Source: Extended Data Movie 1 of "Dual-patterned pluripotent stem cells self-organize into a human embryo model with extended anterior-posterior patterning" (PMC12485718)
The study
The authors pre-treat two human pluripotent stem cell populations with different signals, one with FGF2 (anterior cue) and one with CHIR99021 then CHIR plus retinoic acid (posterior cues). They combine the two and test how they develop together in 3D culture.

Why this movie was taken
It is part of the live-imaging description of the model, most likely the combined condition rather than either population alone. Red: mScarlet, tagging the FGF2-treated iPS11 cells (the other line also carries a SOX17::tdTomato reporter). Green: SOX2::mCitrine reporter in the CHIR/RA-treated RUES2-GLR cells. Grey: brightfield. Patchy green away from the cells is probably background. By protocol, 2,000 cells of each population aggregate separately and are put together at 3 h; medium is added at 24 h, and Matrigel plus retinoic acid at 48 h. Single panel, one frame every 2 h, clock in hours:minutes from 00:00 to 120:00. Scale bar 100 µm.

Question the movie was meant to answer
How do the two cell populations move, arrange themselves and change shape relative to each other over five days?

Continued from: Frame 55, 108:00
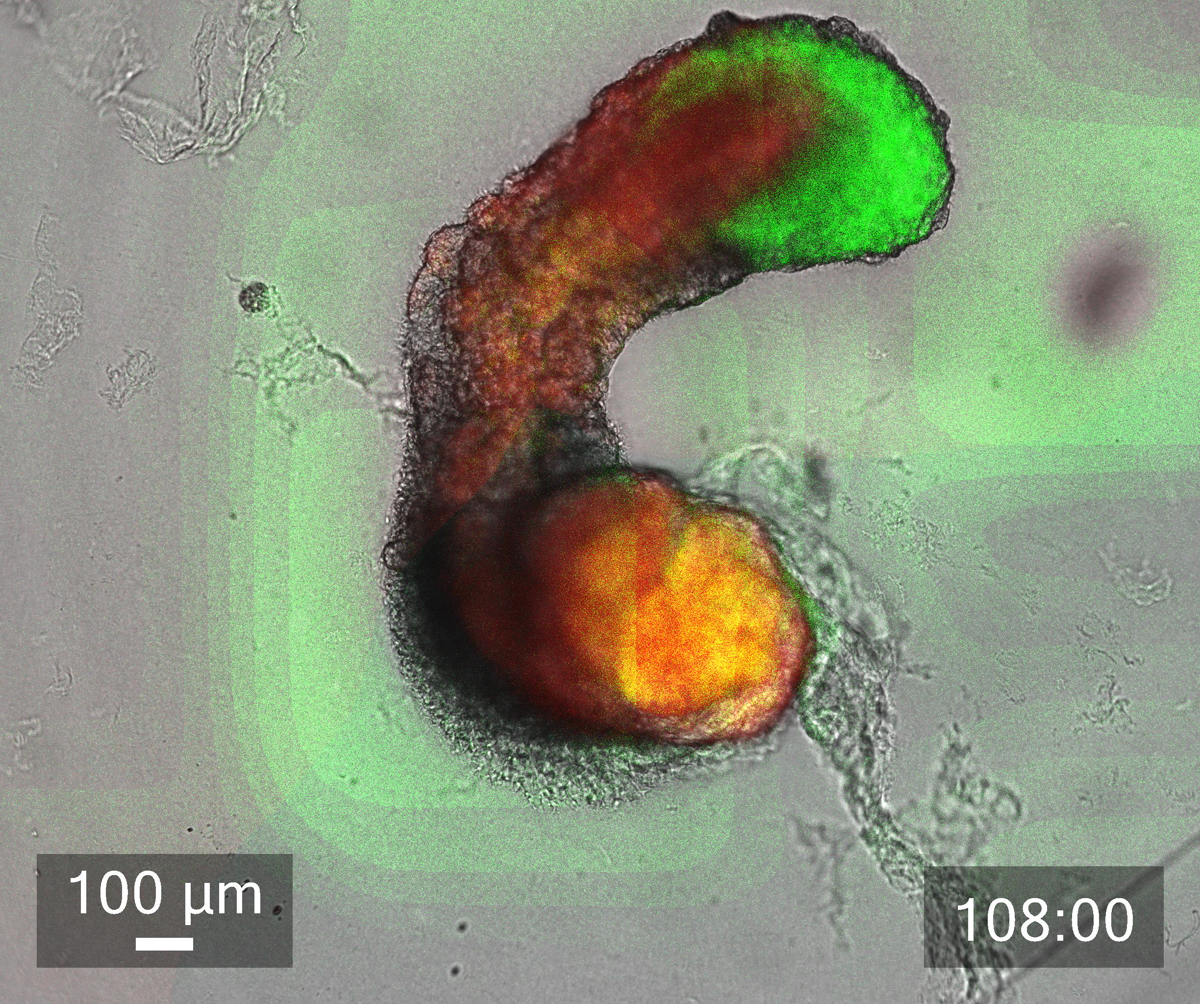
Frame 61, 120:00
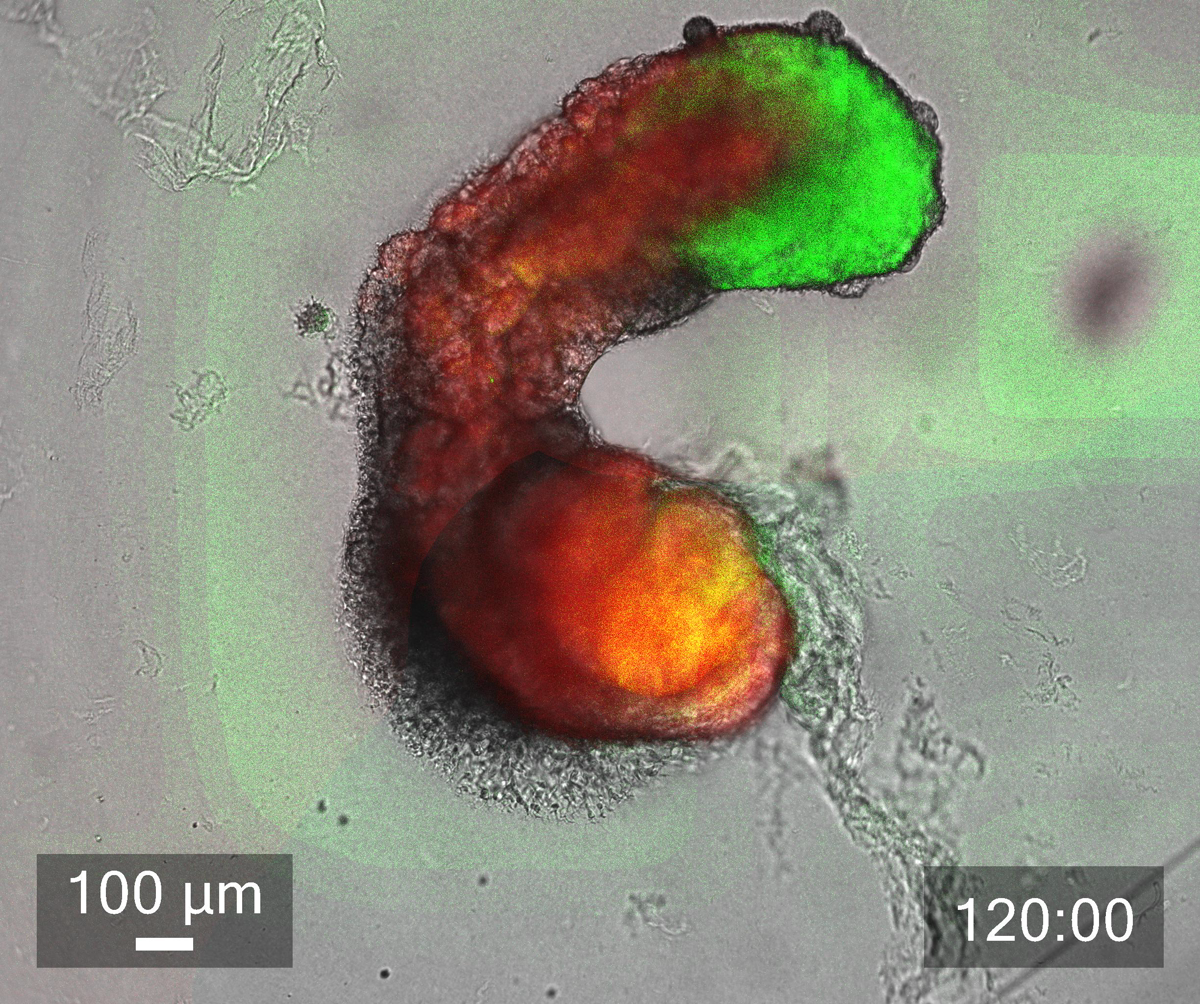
The body keeps closing its C, now with both arms approaching each other. The RUES2 collar bows outward by about 80 µm while the concave edge follows only about 35 µm, so the bend thickens as well as moves. The gap between head and tip shrinks from roughly 370 to 290 µm. The midline barely lengthens and the head keeps its size, so growth at the bend, especially its outer flank, probably drives the closure.

Matrix fragments on both sides converge on the body, by about 90 µm within 400 µm of it and about 55 µm farther out. The decline with distance again fits pulling by attached cells, transmitted through the gel. A granular fringe beneath the head and collar has widened and is probably cells spreading into the matrix: an FGF2-only aggregate recorded in another well grows a similar fringe of spindly cells. It shows little SOX2 reporter.

SOX2 reporter extends slightly along the concave flank, fitting persistent neural progenitors. More rounded bodies sit on the tip, probably shed or dying cells. The collar's interior looks lobulated, without clear paired segments. After five days the populations remain largely regional, with an FGF2 head and a SOX2-positive RUES2 tip.

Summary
This gastruloid builds a body axis from two stem cell populations that adhere and deform together but stay largely regional. The CHIR/RA-treated RUES2 cells compacted within about 2 h. The FGF2-treated aggregate was added by 04:00, and the two compacted and fused into an ovoid by 12:00–14:00, probably through cadherin adhesion and tissue surface tension. From 26:00 the FGF2 tissue was seen partly seated in a RUES2 collar. By 46:00–50:00 it had become a free head and an inner lobe joined by a thin strand. Length rose from about 590 µm at 28:00 to about 1,585 µm along the curved midline at 68:00, probably by proliferation with some rearrangement, neither of which was seen in single cells. Lengthening then faded, to about 1,840 µm by 108:00, while the narrowest part of the collar thickened from about 205 to 370 µm and the body closed into a C. SOX2 reporter strengthened in the RUES2 tip from 62:00, consistent with neural progenitors. The collar showed bulges but no established segments.

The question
At tissue scale the answer is clear: two aggregates fuse (04:00–14:00), the RUES2 tissue forms a collar around or over the FGF2 tissue (26:00–50:00), and the joint body elongates (to about 72:00), then curls and thickens (to 120:00). The final order is an FGF2 head, a middle with little SOX2 reporter and FGF2 tissue running through it, and a SOX2-positive RUES2 tip. Limited mixing is likely but not proven. RUES2 cells without SOX2 signal are unlabelled, dense tissue can hide reporter, the red channel could include SOX17::tdTomato, and stepwise display changes confound the late spread of red signal in the collar.

Two companion movies, by their labels the populations alone, give context. The FGF2-only aggregate stays round. The RUES2-only aggregate is still ovoid at 42:00, buds a SOX2-positive tip by 48:00, then elongates and curves after Matrigel. Combining is therefore not needed for elongation. The combined body is already about 910 µm long and slender at 48:00, when the RUES2-only one is about 700 µm and compact, but joining two aggregates, unequal cell numbers and one example of each leave the partner's effect open.

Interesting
1. The collar constricts the FGF2 tissue into two lobes (30:00–50:00). It may squeeze like a contractile ring, or spread over a softer core, while both lobes also grow. The narrowing is fairly sure, the mechanism is not. Laser cuts in the collar, local myosin inhibition and 3D imaging with a constitutive RUES2 label would separate these.

2. SOX2 reporter rises at the tip and along its concave flank while most of the collar stays low (62:00–120:00). A RUES2-only aggregate makes a SOX2-positive tip before the retinoic acid and Matrigel of 48 h, so neither that dose nor the FGF2 lobe is required to start one. Retinoic acid may amplify it, as it raises this reporter in other gastruloids [PMC11469962]. Omit the 48 h retinoic acid, then stain for SOX2, PAX6, TBXT and TBX6.

3. Matrix converges on the body from about 60:00 while it curls (68:00–120:00). The convergence is fairly sure, a causal link is weak: the FGF2-only sphere draws in its gel at a similar rate without bending. Uneven traction or faster outer-flank growth remains possible. Embed beads for traction microscopy, vary gel stiffness, cut matrix attachments, and compare EdU labelling between flanks.

